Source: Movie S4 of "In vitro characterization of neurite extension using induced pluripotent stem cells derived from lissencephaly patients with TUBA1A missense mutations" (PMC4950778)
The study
The authors made induced pluripotent stem cells (iPSCs) from two lissencephaly patients with different alpha-tubulin (TUBA1A) missense mutations, turned them and control iPSCs into neural progenitor cells grown as neurospheres, and compared the neurites of the neurons that form.

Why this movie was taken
It is the control for the patient-line movies. It shows progenitors from 201B7, a control human iPSC line without a patient mutation, labelled with EGFP (green). They were re-aggregated into spheres with cells of the human glial line GDC90, used as a scaffold, and after 24 h plated on Matrigel in differentiation medium. Green marks the iPSC-derived cells and their processes; no separate glial colour is visible in the supplied frames. Single-panel fluorescence time-lapse (IncuCyte), one image every 4 h; the printed clock runs from day 0 to day 7. Scale bar 300 µm.

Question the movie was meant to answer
How do control iPSC-derived cells behave at the edge of the plated spheres over time, in particular whether, how far and in what direction they extend neurites, as a reference for the patient lines?

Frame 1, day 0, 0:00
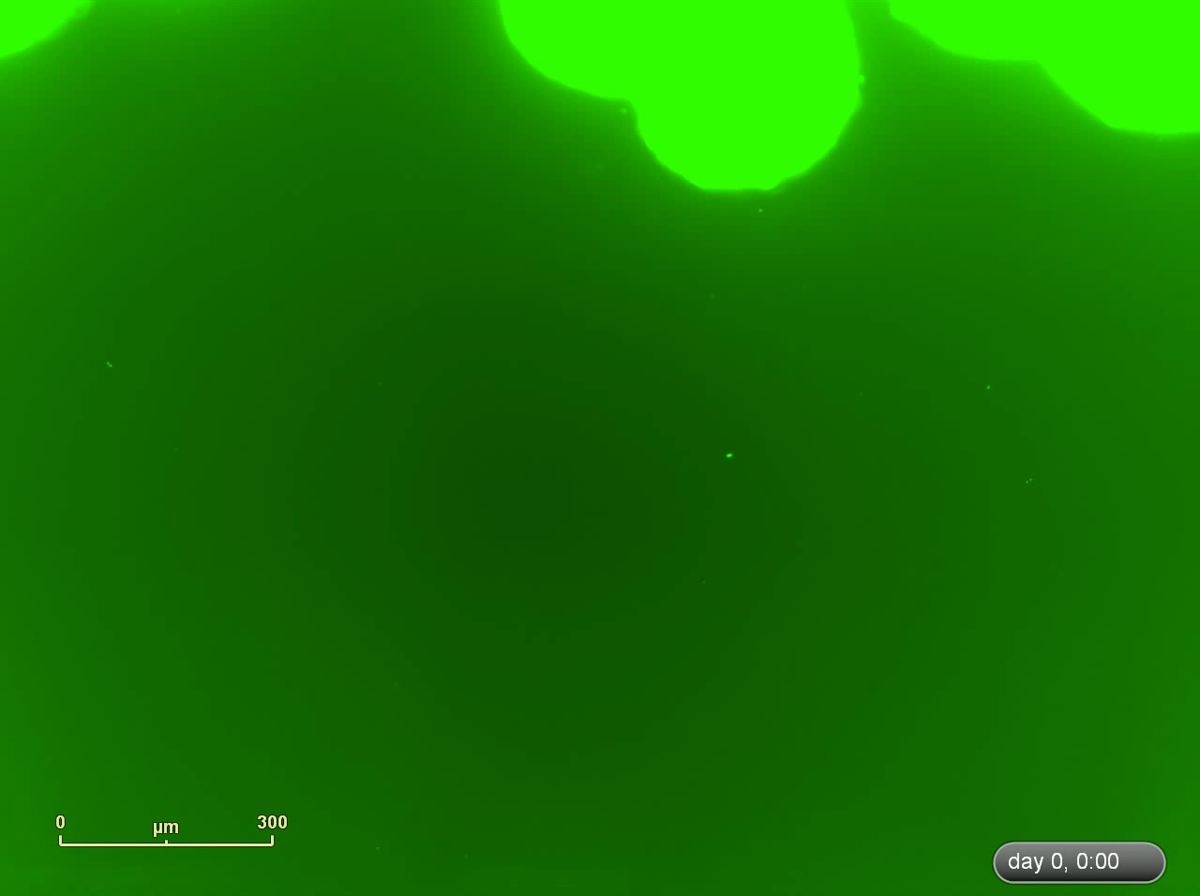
Human neural progenitors from the control iPSC line 201B7, carrying EGFP, sit packed in spheres with unlabelled GDC90 glial cells and have just been placed on Matrigel. In such cultures, integrins on cells at the sphere rim bind the matrix's laminin, and differentiating neurons push out growth cones: actin pulls the tip forward while microtubules, polymers of alpha/beta-tubulin, advance behind it, stiffening the neurite and carrying its cargo. Glia often migrate out too and can provide a surface for neurites to follow. TUBA1A is a major alpha-tubulin of young neurons, so missense mutations could slow or misdirect this growth; this line shows how far and in which direction neurites go without a patient mutation.

The spheres are still compact, and outgrowth has not visibly begun. The rims are smooth and rounded, as expected when cell–cell adhesion still dominates over spreading, and the lobed outlines suggest that neighbouring aggregates are touching or fusing. No process crosses the roughly 1 mm of open matrix beyond them; the few isolated specks are much smaller than cell bodies and are probably debris. EGFP is saturated inside the spheres and glows around them, so individual cells, and very short or fine processes at the rim, could not be seen. Unlabelled glia may already be outside, unseen.

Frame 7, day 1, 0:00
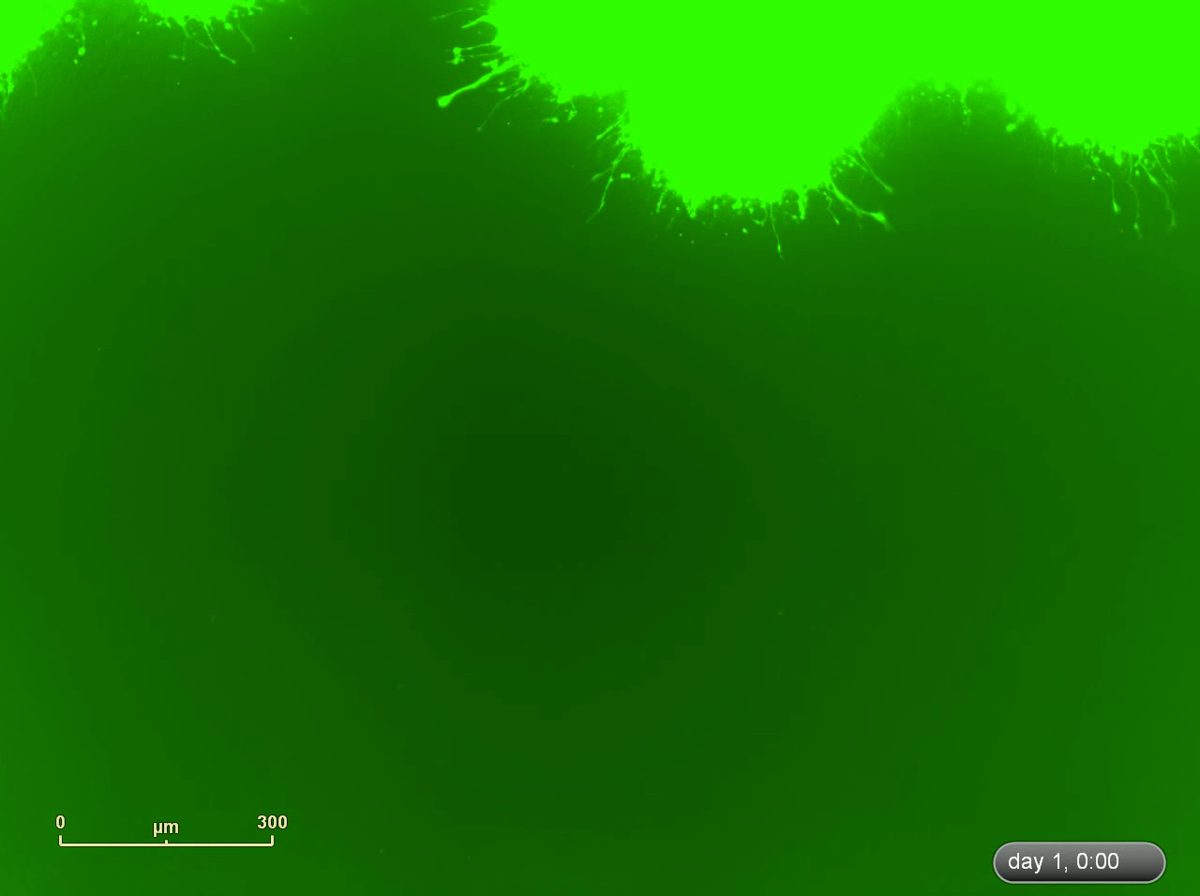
The control cells have begun extending processes: after a lag of roughly 8–12 h, short spikes appear around the sphere rims, then multiply and lengthen through 24 h. The lag probably covers attachment to Matrigel and cytoskeletal reorganisation. The longest processes now reach about 80–120 µm, and one on the central lobe gained roughly 40 µm in the last 4 h, about 10 µm/h, a plausible pace for actin-led tips backed by growing microtubules.

Most processes point outward, away from the rim, into open matrix. Crowding and available adhesive substrate could explain this, as could unseen glia acting as a track. Several end in a swollen or triangular tip, suggesting growth cones, although the larger swellings could be migrating cell bodies, and EGFP alone cannot prove neuronal identity.

The central and right-hand spheres have merged across their gap, supporting the earlier suggestion of fusion. The rim itself advanced little, so processes, rather than a spreading cell sheet, lead the outgrowth.

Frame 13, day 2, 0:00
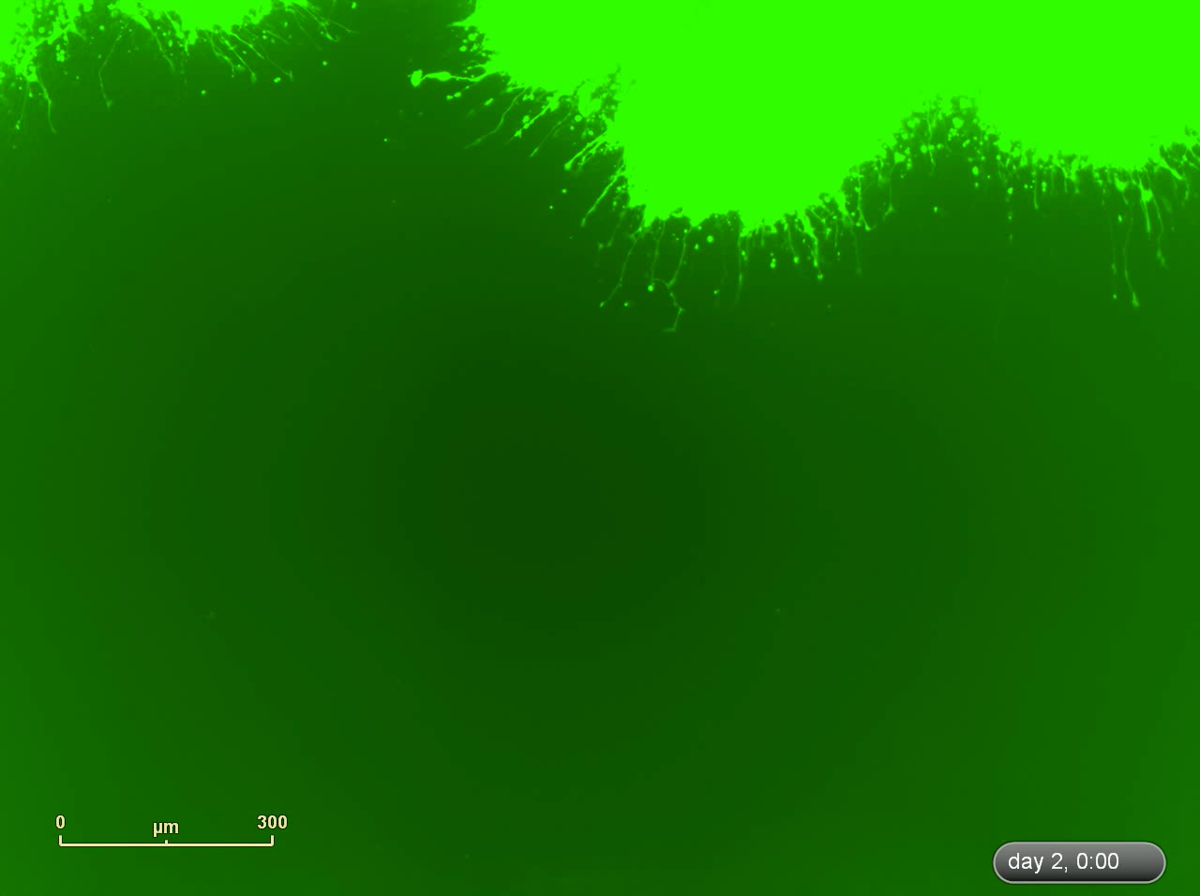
The control cells keep adding outward-pointing processes, but individual processes are unstable, so the fringe grows by extension and loss together. The clearest case, on the central lobe, advanced at about 17–18 µm/h for 8 h, nearly paused for 4 h, then resumed at about 10–13 µm/h until it reached roughly 240–260 µm from the rim at day 1, 16:00. By 20:00 its tip and shaft were gone. Retraction, detachment or death of the cell could each explain this within one 4 h gap. Its large swollen tip could be a growth cone or a cell body moving out with a trailing process.

The surviving fringe is denser on all spheres, with its longest processes about 140–200 µm, the longest on the right-hand sphere. Most still run radially. One on the central lobe is met partway along by a second process and its tip hooks sideways, so contact or local adhesion may be pulling it off line. Small round EGFP bodies now dot the fringe; these may be varicosities, emerging cells or fragments. The rims barely advance, so processes still lead.

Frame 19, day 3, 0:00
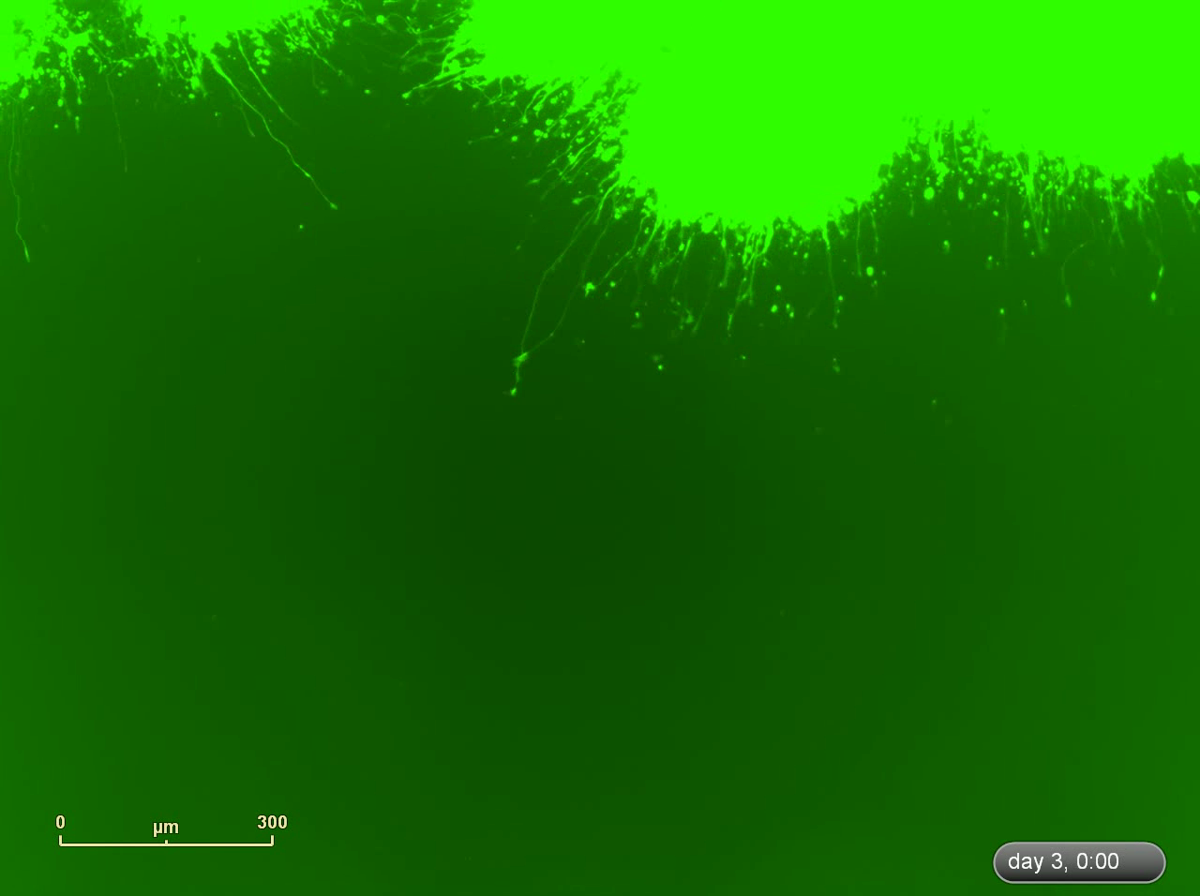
The control neurons can now sustain longer growth: a few processes outrun the fringe and persist, while others still fail. From the central lobe, one process lengthened at about 6–9 µm/h, sped up to about 20 then 14 µm/h between 12:00 and 20:00, and then nearly stalled about 330 µm from the rim. A second process, or a branch, now meets it just behind the tip. Contact could lead to bundling (fasciculation) and may have slowed the tip. On the left-hand sphere, another process reached about 270 µm, its last 4 h at roughly 20 µm/h. Such lengths probably need microtubules and transport that keep pace with the growth cone.

The hooked process straightened and extended by 4:00, then lost its distal tip by 8:00; a ragged proximal shaft remained until 20:00, so this was partial failure rather than loss of the whole process. More round EGFP bodies lie beyond the rims; one moved outward at about 5–10 µm/h before pausing, favouring a migrating cell or a growth cone with a faint shaft over debris. Direction remains mainly radial, and the saturated rims barely advance.

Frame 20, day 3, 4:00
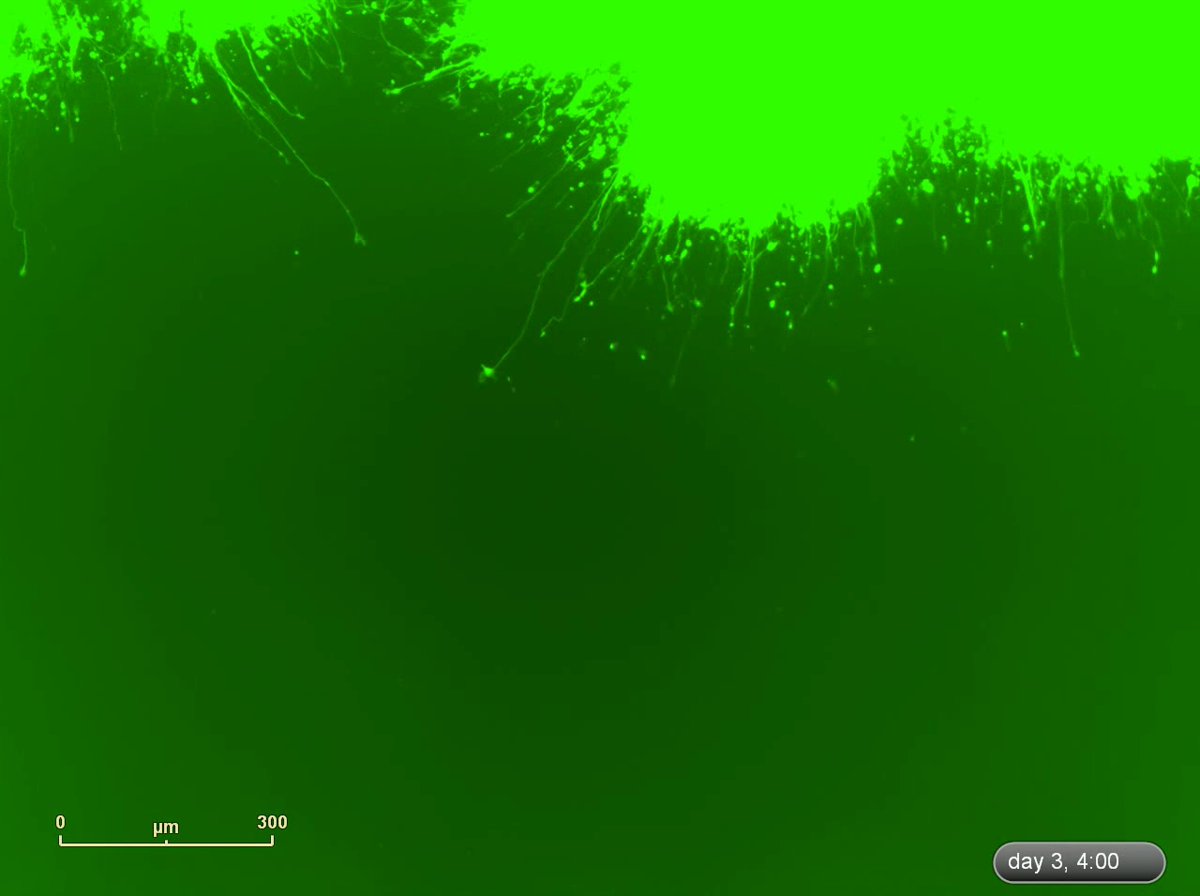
The control neurons keep extending, but the leading contact on the central lobe did not last. The two processes have separated: the second now ends freely about 95 µm short of the first, with a wavy shaft, as if slack after losing an anchor. This weakens the earlier suggestion of bundling. The first straightened and its swollen end swung sideways into open matrix, perhaps because tension was redistributed. Its reach remains about 330 µm, so this is mainly reorientation, with the former outermost tip reduced to faint specks.

Elsewhere growth is fast. The left-hand sphere's leader advanced about 60 µm (15 µm/h), also to roughly 330 µm, while a right-hand process gained about 80 µm (20 µm/h) as its curved shaft straightened. That would fit traction from the growth cone, with microtubules and new membrane probably filling in behind. A faint long process has also appeared below the central lobe. Direction remains mostly radial, and the saturated rims hardly move.

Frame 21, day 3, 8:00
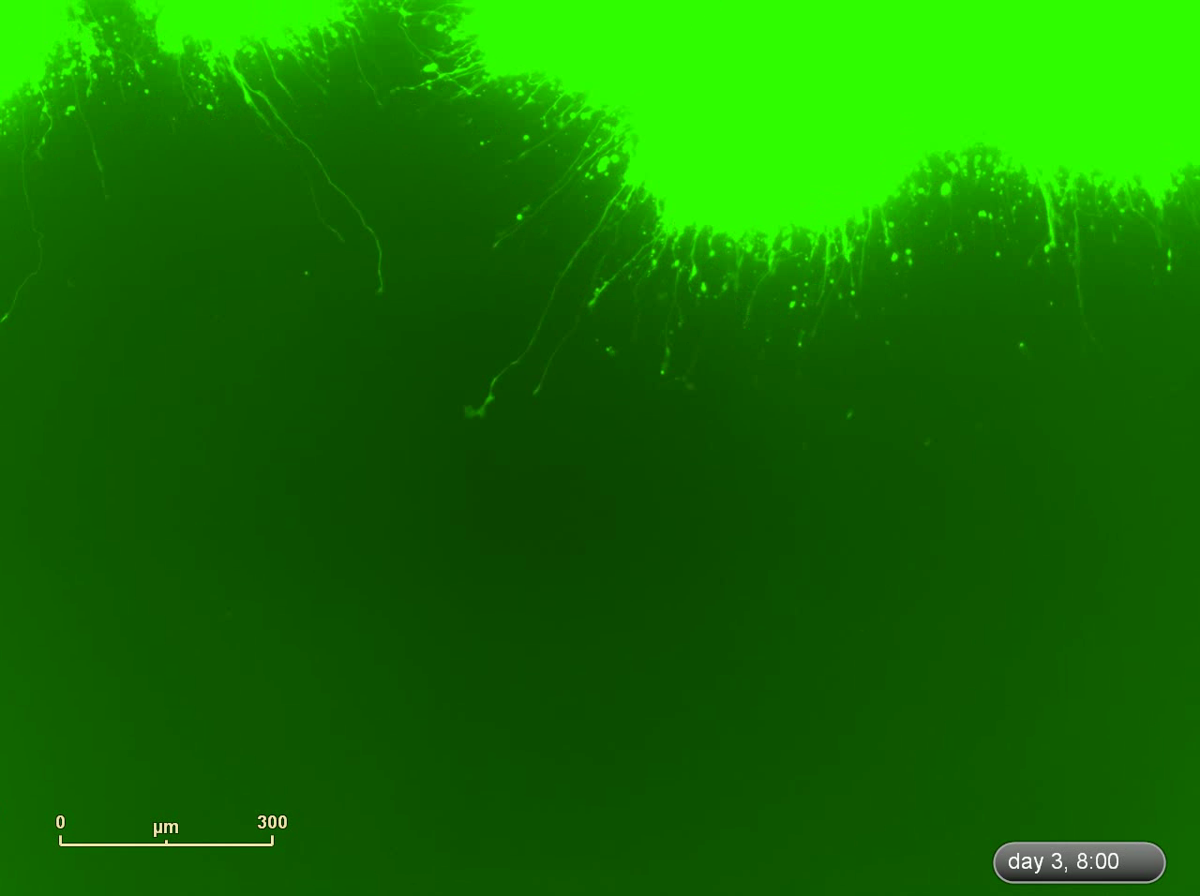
The control neurons are in a phase of sustained elongation, with several leading growth cones advancing together. Allowing for a small shift of the field, the left-hand sphere's leader gained about 60 µm (15 µm/h), and so did the central lobe's; both now reach roughly 380–400 µm. Microtubule assembly and membrane delivery are probably keeping pace with tip traction.

The second central process recovered: its wavy distal shaft straightened and its tip advanced about 80 µm (20 µm/h). Re-anchoring and renewed pulling would explain both, and it stays separate from its neighbour, again arguing against stable bundling. Beside the left-hand leader, a thinner process that was already visible 4 h ago, when it was much shorter, now runs almost parallel. If it is the same one, it gained nearly 120 µm, about 30 µm/h and twice the leaders' pace, perhaps helped by following its neighbour.

Growth is not uniform. The right-hand process stalled, and its end faded and lost its bright tip, suggesting collapse or thinning, though defocus could contribute. The process at the far left edge bent sideways as it lengthened, so steering departs locally from the radial trend.

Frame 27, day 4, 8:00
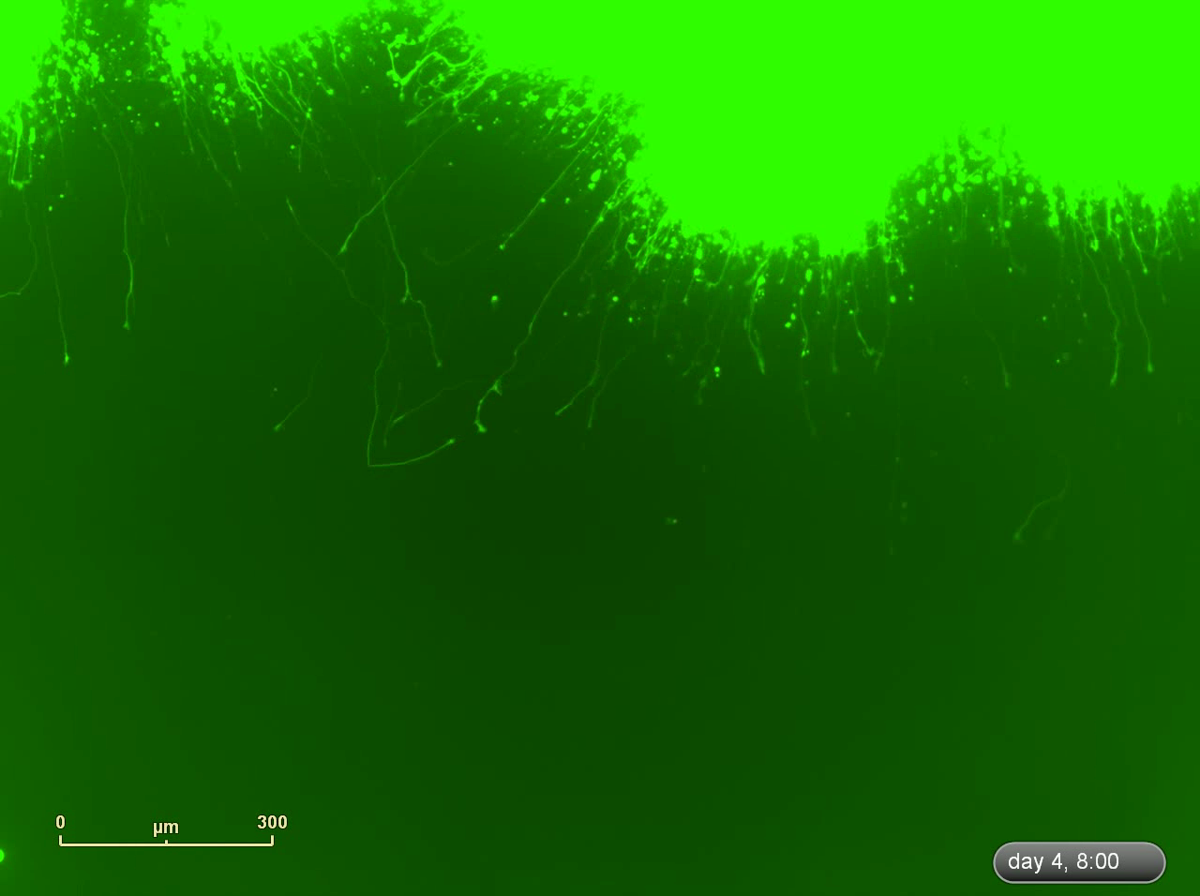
The control neurons now show both sustained elongation and sharp steering, while many more processes join them. The left-hand sphere's leader ran outward about 280 µm in 16 h (average 17 µm/h, from roughly 7 to 26), then from day 4, 0:00 turned, ending with a distal segment of about 125 µm nearly perpendicular to its shaft. The corner lies about 600 µm from the rim it came from, and the tip points toward the central leader, now only about 35 µm away. The straight arms meeting at a sharp corner suggest an adhesion point under tension, with microtubules redirected into the new segment. A diffusible cue, unseen glia or uneven matrix could cause the turn.

The central leader meanwhile advanced and retracted by tens of micrometres around 400 µm, so traction no longer gave net growth. Processes from neighbouring rims cross in the cleft and continue, with no clear bundling. Near the right-hand sphere, a faint process reaches about 480 µm, but its shaft cannot be followed back. Rounded cell bodies stand out at the loosening rims, yet processes still lead.

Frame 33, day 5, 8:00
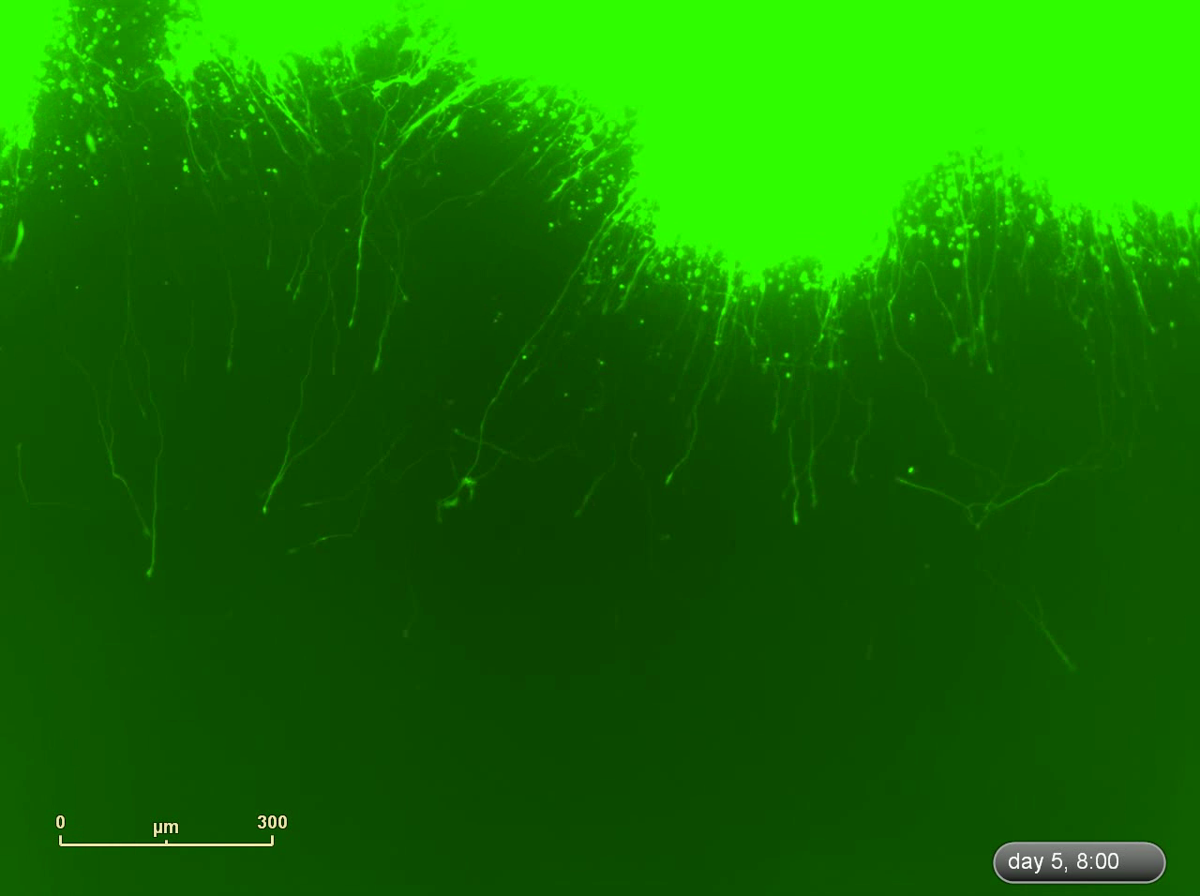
The control neurons keep elongating as a growing population, with new leaders replacing the old. Two processes, one from the left-hand sphere and one entering the left-hand cleft from its central side, each advanced about 350–380 µm in 24 h, roughly 15 µm/h. The second kept a fairly even pace; the first almost stalled around 16:00–20:00, then sped up to about 25 µm/h. The shorter central fringe nearly doubled, to about 340 µm. Microtubule assembly and transport are probably sustaining growth in many neurons at once.

Former leaders met. By 12:00 the sharply turned arm had reached the central leader's swollen tip, and a growth-cone-like end ran on beside the leader's shaft, back toward the central rim, at first about 35–40 µm/h and then 25 µm/h. Its corner rounded, but the link persisted until about 20:00 and then faded. The neighbouring neurite probably served as a track, though a new branch of the leader is possible. The central leader gained roughly 90–125 µm and now ends in a branched tangle. Bright strands in the left-hand cleft could be fasciculation or overlap.

Beyond the right-hand sphere, one arm grew sideways at about 7–14 µm/h, then bent into a V, as if a crossing process pulled on it. Another tip there stood still near 590 µm from 20:00 to 4:00, then resumed to about 630 µm. Steering increases far from the rim.

